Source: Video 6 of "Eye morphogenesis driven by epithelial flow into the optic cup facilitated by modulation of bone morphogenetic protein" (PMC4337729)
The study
The authors film living zebrafish embryos while the two-layered optic vesicle becomes the optic cup, follow where cells of the lens-facing and lens-averted layers go, and test the role of BMP signalling.

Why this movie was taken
It is the BMP4 overexpression condition. The embryo carries rx2::BMP4, which drives BMP4 throughout the developing eye. Nuclei are green from injected H2BGFP RNA (nuclear GFP); labelling is mosaic, so brightness differs between cells. The movie appears to be a single optical section from a 4D confocal/multiphoton recording of an anaesthetised embryo in agarose. The caption says the orientation is as in Figure 3, probably the dorsal view. Imaging starts at 16.5 hours post fertilisation, one frame per 15 min; 70 frames, about 17 h if each is one time point. Single panel; no printed clock, labels or scale bar. The control is a separate movie.

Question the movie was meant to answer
How do cells of the optic vesicle move, and where do they end up, when BMP4 is expressed across the whole eye?

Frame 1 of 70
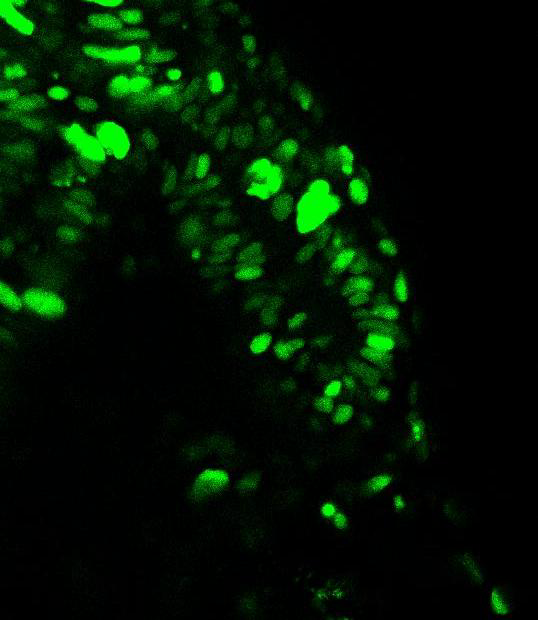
At 16.5 hpf the eye is still an optic vesicle, a flattened outpocketing of the forebrain that has not yet folded into a cup. Elongated nuclei of the brain neuroepithelium probably line the brain side of the crease. From there the vesicle extends as a wing toward its free end, probably the temporal (posterior) one, because the optic stalk joins the nasal side (PMC6395882), and it lies beneath the thin, flat nuclei of what is probably the surface ectoderm. Its nuclei form two bands: a lens-facing layer under the ectoderm, and a lens-averted layer on the deeper side. Many are elongated across their layer, as expected of a pseudostratified epithelium, and the lens-facing sheet shows no clear concavity yet.

In normal zebrafish eyes, the lens-facing layer bends inward around the lens while much of the lens-averted layer flows around the rim to join it as neural retina; a small remainder spreads as pigment epithelium. BMP4 is normally restricted, mainly to the dorsal eye, and BMP antagonists temper its signalling. Here rx2 drives it throughout the eye, testing whether that flow tolerates widespread BMP.

H2BGFP marks nuclei, not BMP activity, so the uneven brightness reflects mosaic RNA inheritance. The saturated clumps could be heavily loaded or abnormal cells. One frame cannot show movement, but both layers are populated at the start.

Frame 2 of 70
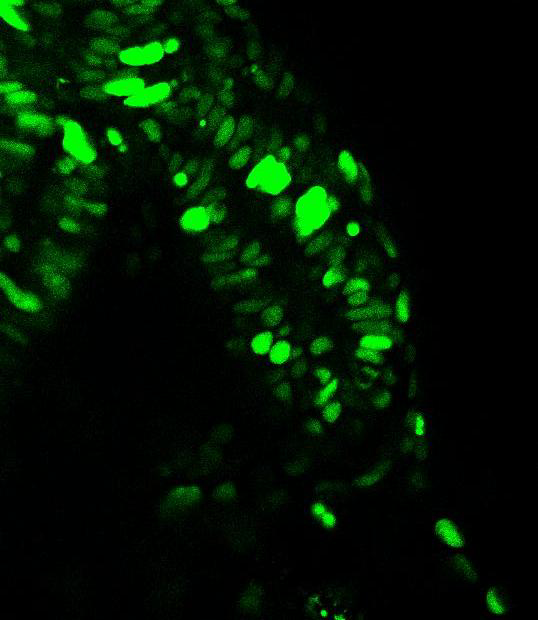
The optic vesicle keeps its two-layered form over these 15 minutes, with no clear folding or flow around its rim. In the lens-facing layer, a recognisable stack of transversely elongated nuclei keeps nearly the same order and place beneath the surface ectoderm. The paired bright nuclei in the lens-averted layer also stay close to where they were. Any rim movement is therefore too slow to resolve in one interval, and this says nothing yet about BMP4, since control cells would probably also move little in 15 minutes.

Nuclei change more in the neighbouring brain wall and the adjoining lens-averted layer, where a very bright nucleus or clump now appears. Pseudostratified cells shuttle their nuclei between apical and basal sides as they cycle, which could contribute. However, many nuclei changed at once, so a small shift of tissue through the optical section is at least as likely, and the new clump need not be a newly arrived cell. Small, round bright bodies might be dying-cell fragments, but their fate is not shown.

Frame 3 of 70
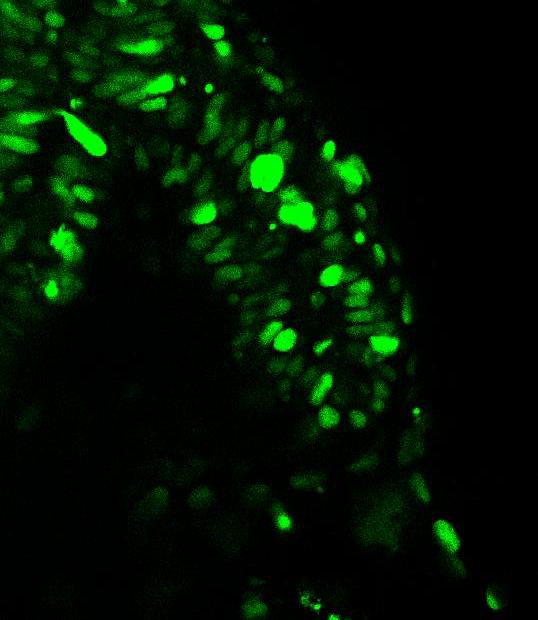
The optic vesicle still has two separate layers and no cup. Beneath the surface ectoderm, the lens-facing cells keep their stack of transversely elongated nuclei in much the same order, and the sheet has not bent inward. In the lens-averted layer, the paired bright nuclei stay together but tilt and draw closer, with one now more elongated. That fits small nuclear movements within pseudostratified cells better than a sheet sliding toward the rim.

At the crease between brain and eye, a strongly labelled cell now appears slimmer, with a thin extension toward the brain wall. It may be a stretched neuroepithelial cell, with excess H2BGFP outlining more than its nucleus, though migration cannot be excluded. Nearby brain nuclei change or dim together, so some of this probably reflects a different depth of section. Half an hour in, no rim flow is resolved, which is still too early to implicate BMP4.

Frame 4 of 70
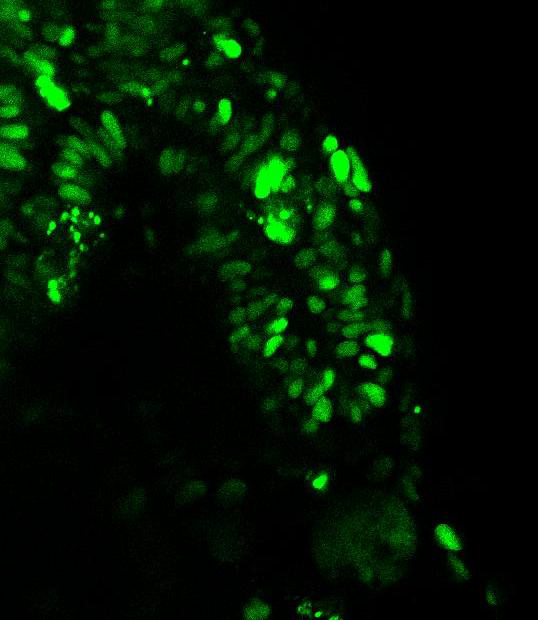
The optic vesicle still has two layers with no inward bend, and its distal half is the steadiest part. The bright lens-facing nucleus and the stack beside it have barely moved under the surface ectoderm, and the lens-averted pair stays together, now end to end. Forty-five minutes in, rim flow is still unresolved.

The brain wall and crease look very different. Elongated nuclei now fan around the crease, as expected where a pseudostratified sheet turns, and the slim cell from the last frame cannot be followed with confidence. So many nuclei changing at once, while a large, diffuse rounded body widens beyond the vesicle, point mainly to a different depth. That body is too big for an ordinary nucleus and could be a yolk syncytial nucleus.

Where irregular bright clumps lay in the brain wall, small round bodies are now scattered, and similar specks surround a clump in the part of the lens-facing layer nearer the brain. They resemble apoptotic fragments, possibly from heavily loaded cells, but without a control a BMP4 effect cannot be inferred.

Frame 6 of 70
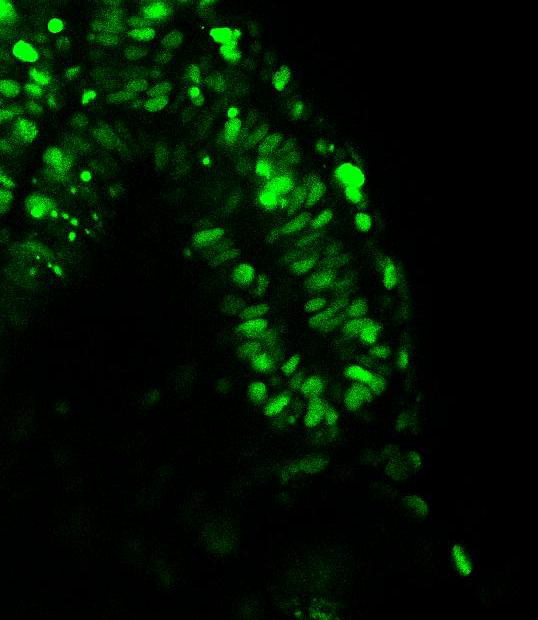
The optic vesicle now shows its architecture more clearly: two epithelial sheets joined around the distal rim, with a narrow nucleus-free band between them. That band probably holds the collapsed ventricular lumen and the apical ends of both sheets. The lens-facing layer is a thick, crowded stack of transversely elongated nuclei, while the lens-averted layer is thinner and sparser toward the brain. At the rim, nuclei form a continuous turn, the route by which cells would flow, but they cannot be tracked around it. The lens-facing sheet still does not bend inward at 75 minutes.

The clearer separation need not mean the tissue reorganised, because the large body beyond the vesicle faded as well, suggesting another change of depth. The lens-averted pair followed earlier can no longer be identified with confidence. The specks around the lens-facing clump have mostly gone, and those in the brain wall are fewer, through clearance or loss from the section.

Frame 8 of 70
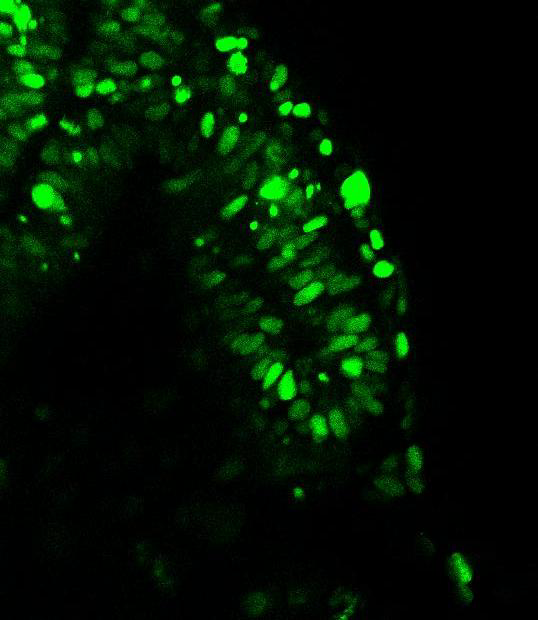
The optic vesicle remains an uncupped, two-layered sac at about 18.25 hpf, but its rim is now better defined as a bend. Rim nuclei fan around the turn with their long axes pointing toward the nucleus-free band, as expected where pseudostratified cells round a fold. The lens-averted layer looks sparser and dimmer toward the brain, with its brighter nuclei near the rim. Flow toward the rim could do this, but nuclei change identity too much between time points to show it, and depth drift remains possible. The lens-facing stack stays straight.

Within that layer, the bright clump has become a large body with several small round bodies around it. This strengthens the case for dying cells and their fragments, without tying the death to BMP4.

In the brain wall, a nucleus with coarse, speckled chromatin is followed 15 minutes later by a compact bar nearby. This is probably one cell going from prophase to metaphase, suggesting that the embryo's neuroepithelium is still proliferating.

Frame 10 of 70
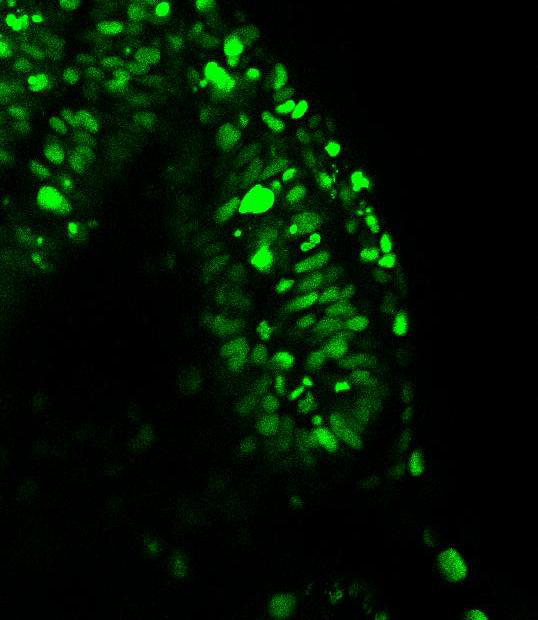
Cells of the optic vesicle are now dividing at the narrow band between the two layers, which supports reading it as the collapsed lumen lined by apical surfaces. Near the rim, the bright teardrop-shaped nucleus of the lens-averted layer condensed into an irregular bar within 15 minutes. Slim paired bars now lie there, probably its separating chromosomes, though intermediate steps were missed. Another compact bar borders the band on the lens-facing side, and a ragged clump on the lens-averted side could be a further mitosis. Pseudostratified cells normally bring their nuclei to the apical side to divide, so some nuclear movement here reflects the cell cycle rather than rim flow.

At the surface, a large saturated body, probably in the ectoderm, became lobed and then gave way to a smaller clump with fine specks, consistent with cell death. The swollen body in the lens-facing layer persists, so death is not confined to the eye.

The middle of the lens-facing layer now lies about half a nuclear length farther from the surface than it did an hour ago, while its distal end has hardly moved. The stack itself is not clearly curved at about 18.75 hpf, so this could be a tilt of the sheet or the first step of bending. No cell is seen rounding the rim.

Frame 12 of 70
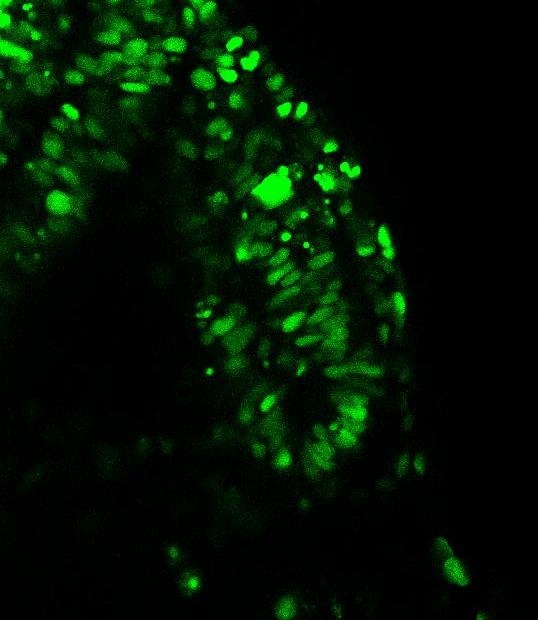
The lens-facing layer is probably starting to bend at about 19.25 hpf. Its mid-portion keeps drawing away from the surface ectoderm over two more time points while its distal end stays forward. A few ectodermal nuclei now lie in the space, perhaps from a thickening lens placode. The indentation is shallow and many nuclei changed together, so a different depth of section could add to it.

The vesicle is also lengthening. Over the past hour its free end advanced away from the brain by about one nuclear length, while the ectoderm shifted only slightly, as growth or rearrangement of both sheets would produce.

Near the rim, the nucleus-free band is wider. The mitotic bars beside it vanished within 15 minutes, another bar appeared on the lens-facing side, and that too is gone. Quick divisions followed by nuclei leaving the apical surface could partly clear the band, though the lumen may also have opened. The lens-averted layer has become patchier toward the brain, but no nucleus can be followed around the rim, so flow remains unproven.

The swollen body persists with fragments around it. New fragments at the lens-averted layer's outer edge suggest death, or uptake of debris, there too.

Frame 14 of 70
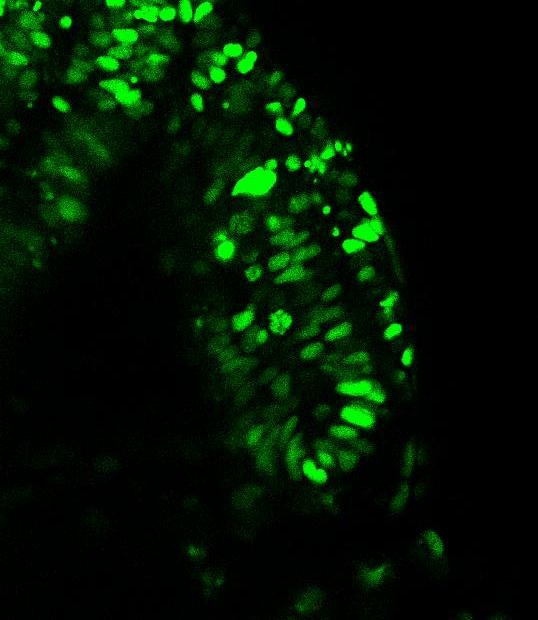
A cell in the lens-facing layer is now entering mitosis, and this time the lead-up can be seen. A bright, elongated nucleus edges toward the lumen-side band over three time points with little change in level along the sheet. By 19.75 hpf it is round with coarse, clumped chromatin, as in prophase. This is probably interkinetic nuclear migration, so movement across the layer need not mean flow. A smaller nucleus nearby shows similarly coarse chromatin.

The gap between the middle of the lens-facing layer and the surface has persisted and now holds more nuclei. They fit a thickening lens placode, which modestly strengthens the case for a shallow bend, though some may have entered by depth change.

At the rim, a continuous fan of nuclei joins the two layers. A bright, bilobed nucleus now sits at the turn; it could have come from the lens-averted side or be a recently divided pair, so flow remains unproven. The swollen body persists, while fragments at the lens-averted layer's outer edge have largely disappeared.

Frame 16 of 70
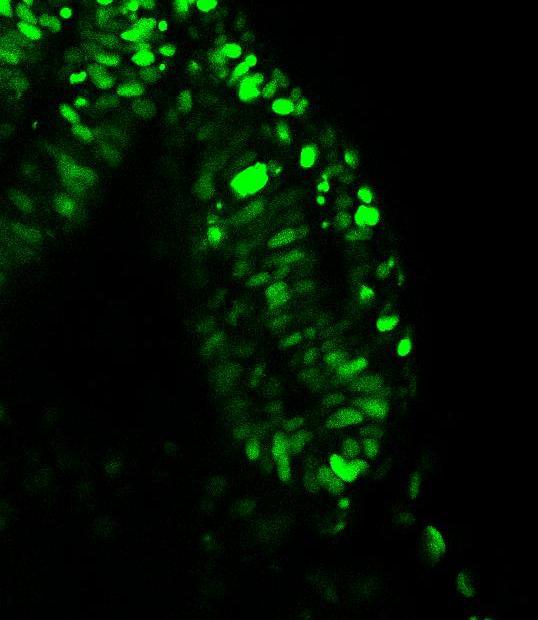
The rim of the vesicle now gives its first fairly traceable hint of flow. By 20.25 hpf the very bright lobed nucleus at the turn has advanced in two similar steps, about one nuclear length in total, toward the lens-facing side, while nearby ectodermal nuclei and the swollen body stay almost in place. That makes whole-embryo drift an unlikely cause. Dimmer rim nuclei beside it may be moving the same way but cannot be matched reliably. The direction fits lens-averted cells feeding around the rim, though one cell does not establish flow of the sheet.

The middle of the lens-facing layer stays set back, with a clearer gap beneath the clustered, probably placodal nuclei and the distal lip projecting forward. This persistence strengthens the case for shallow cupping despite BMP4.

The prophase nucleus was gone within 15 minutes, without a visible anaphase; the large, squarish nucleus now nearby could be another cell preparing to divide.

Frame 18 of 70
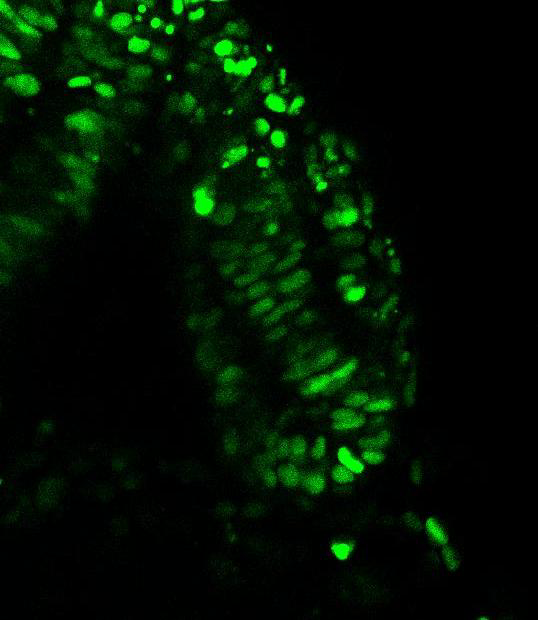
The swollen, heavily loaded body in the lens-facing layer is gone within 15 minutes. A smaller nucleus and a cluster of round fragments take its place, and few fragments remain by 20.75 hpf. This fits a dying cell breaking up and being cleared, though a depth change could have swapped some bodies. At the lens-averted surface, a lobed body moves about two nuclear widths toward the brain in two steps, away from the distal rim. It may be debris or a cell engulfing it, so it is weak evidence against rim flow.

The bright rim nucleus narrows but barely advances, and nearby ectodermal nuclei shift at least as much, so the hint of flow is not strengthened. The lens-averted layer is sparse while rounded nuclei crowd the rim, consistent with cells gathering there but not proof of it.

Beneath the surface, nuclei now stack transversely in a column, firming up the placode reading. The lens-facing layer remains set back from it, so shallow cupping persists.

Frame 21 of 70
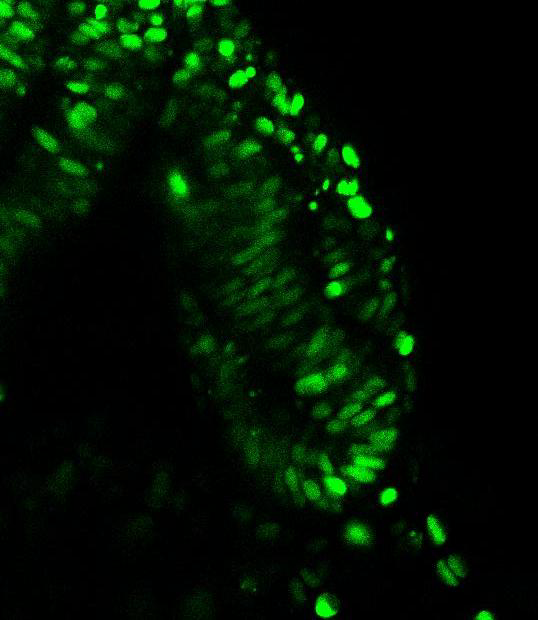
The lens placode is thickening inward against the retina at about 21.5 hpf. Its bright placodal nucleus moves steadily about one nuclear width toward the lens-facing layer, while the outer ectoderm barely shifts, and nuclei now fill the space between them. The retinal layer remains set back behind it as a long stack of transverse nuclei, so shallow cupping continues despite BMP4.

At the rim, the crowded nuclei become more elongated. Beyond them the lens-averted layer remains as a thin, dim and sparse row that can still be traced from the rim toward the brain. A thin row fits some feeding around the rim but does not show it, because a cluster near the surface vanishes within 15 minutes, showing that depth also changes. The bright rim nucleus is level with its earlier place or only slightly advanced, among neighbours that make its identity uncertain, so the earlier step around the rim has not continued at that pace.

The lobed body on the lens-averted surface keeps moving toward the brain and becomes a smooth oval, which makes a moving cell likelier than debris. Beyond the rim, one ectodermal nucleus turns irregular, then bar-like, then paired, probably a division.

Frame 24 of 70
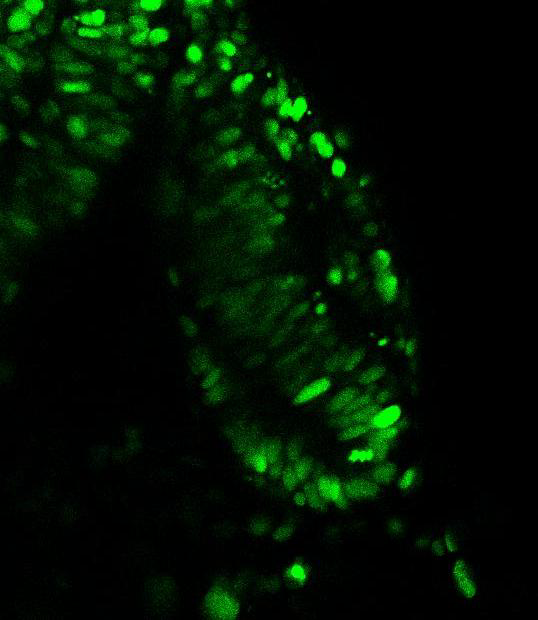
A rim cell on the lens-facing side enters mitosis by 22.25 hpf. Its bright, smooth nucleus keeps its place for two time points, then condenses into a ragged bar at the lumen-side band, probably a late prometaphase or metaphase plate. It sits where the bright rim nucleus slowed earlier, so this may be the same cell, which would mean that it stopped at the turn and divided instead of sliding on. Division therefore continues in the BMP4-expressing eye as the rim reshapes.

Flow around the rim is not strengthened. Dim nuclei form a continuous, fairly thick band from the turn onto the lens-averted side, and farther toward the brain that layer remains a thin row of scattered nuclei. In the lens-facing layer, a bright pair gives way to one slim nucleus at almost the same level, so no steady sliding is evident there.

The retina still curves around the lens placode without clearly deepening. Small, dense bodies at the lens-retina border suggest local cell death. The oval body on the lens-averted surface stops and fades over successive time points, probably leaving the section.

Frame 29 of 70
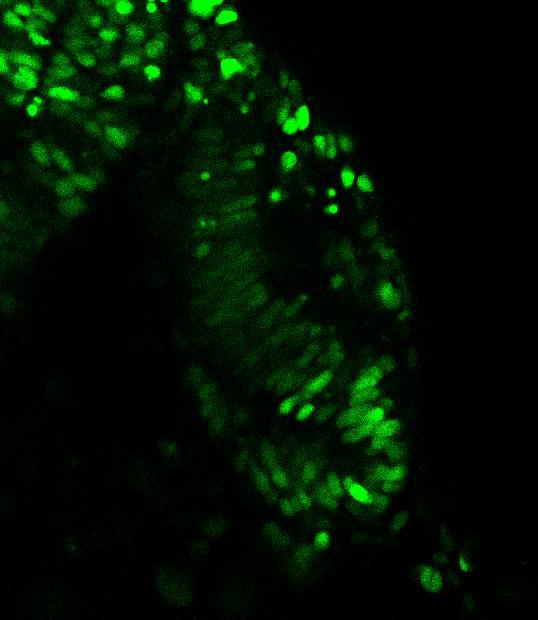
The retina is cupping more deeply by about 23.5 hpf. The middle of its lens-facing layer draws back by roughly one nuclear length, while the ectodermal nuclei opposite barely shift and the distal lip stays forward. The space in front of it holds few bright nuclei, though poorly labelled lens cells could lie there. Small round bodies between ectoderm and retina persist for an hour, probably apoptotic fragments awaiting clearance.

At the rim, a bright nucleus advances about one nuclear width toward the lens-facing side, slowing and elongating, although its identity at the start is uncertain. Behind it, a recognisable group of lens-averted nuclei slides toward the rim by over half a nuclear length more than the brain and ectoderm shift. Together these support some continued flow despite BMP4. Nuclei still line the lens-averted side, so any transfer is incomplete.

The earlier mitotic cell loses its ragged chromatin without clear daughters. Farther into the lens-facing layer, a large, coarse nucleus gives way within 15 minutes to two smaller ones side by side at the lumen, probably a division.

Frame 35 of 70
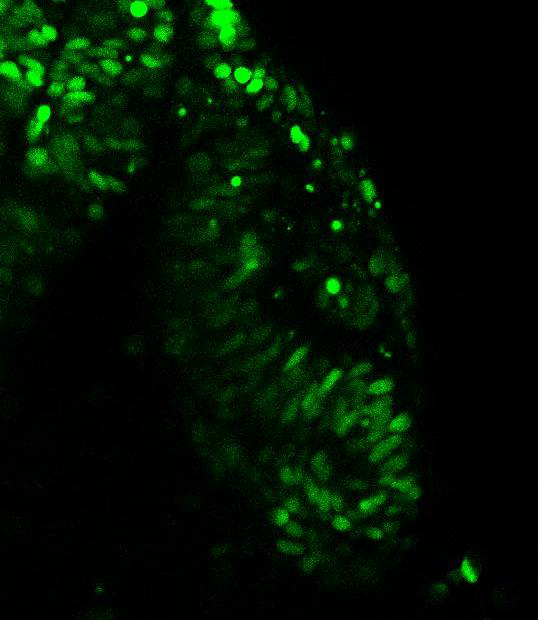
The lens is now taking shape as a rounded mass behind the thin surface ectoderm. By about 25 hpf, dim nuclei that had formed a loose cluster outline a disc, confirming that the dark-looking space in the cup contained poorly labelled lens cells. The retina remains folded around it without clearly deepening.

The lens-averted row of nuclei gradually retreats toward the rim by about one nuclear length, then becomes diffuse, while a bright cell beyond the rim stays put. This fits continued feeding around the rim, though dimming from depth or label dilution contributes. The bright rim nucleus followed earlier holds still for an hour before disappearing, so uniform, steady flow is not supported.

In the lens-facing layer, one nucleus shifts toward the lumen, rounds up and vanishes within 15 minutes, consistent with apical migration before an unseen division. Round fragments change partners along the lens-retina border, and some lie within the retinal layer, perhaps engulfed. A larger dense body appears abruptly in the lens, probably another dying cell.

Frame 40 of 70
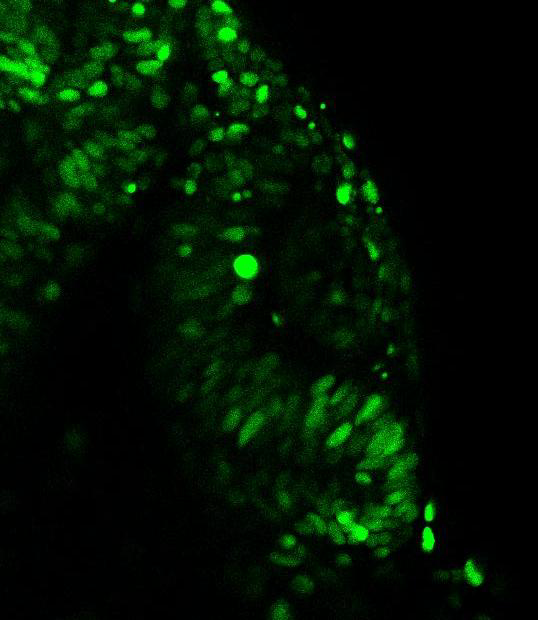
One retinal cell in the lens-facing layer is probably dying. By 26.25 hpf, a loose, speckled patch among its elongated nuclei has brightened, become lobed and then formed a smooth, saturated sphere that holds its place. This sequence fits chromatin condensation and cell rounding better than mitosis, although depth change or merging debris could contribute. The dense lens body meanwhile fades over three time points, through clearance or loss from the section.

Brain, ectoderm and rim all shift backward together by about half a nuclear length, so displacements in the eye must be judged against this whole-head movement. Near the distal lip, a bright nucleus appears at the lumen side of the lens-facing layer and then stays within about half a nuclear length for an hour. Its neighbours move little more than the head does, so neither sliding around the rim nor a complete apical migration can be followed here.

The lens-averted side still has nuclei near the turn, and the bright rim nucleus barely advances, so completed transfer is not shown. Bright cells appear between the lip and surface; they could be migrating periocular cells or ectoderm. Rounder nuclei at the brainward end suggest another change of depth, and the cup does not clearly deepen.

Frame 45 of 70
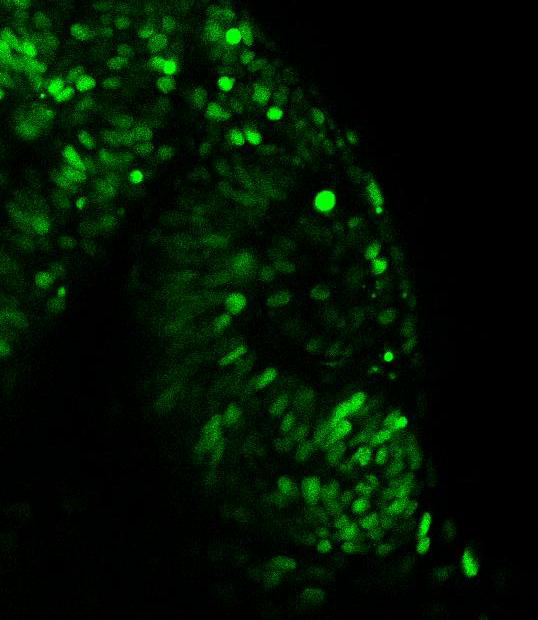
The lens now stands out as a rounded body of cells by about 27.5 hpf, with scattered nuclei outlining it and radially elongated retinal nuclei curving behind it. A bright nucleus in the distal lip holds its place for four time points, so the retina changes little there and sliding is not evident. Dense, small nuclei fill the rim, but a separate lens-averted row is hard to trace; transfer into the retina or an oblique section could explain this.

A rim cell probably divides: a coarse nucleus becomes a ragged clump nearer the lumen, then two short parallel bars, successive stages fitting apical mitosis.

The saturated retinal sphere holds for half an hour, then gives way abruptly to a dim round body at the same spot, consistent with clearance or departure from the section. Near the outer lens border, a bright oval nucleus rounds into a similar sphere and moves inward about one diameter, probably a dying cell being displaced.

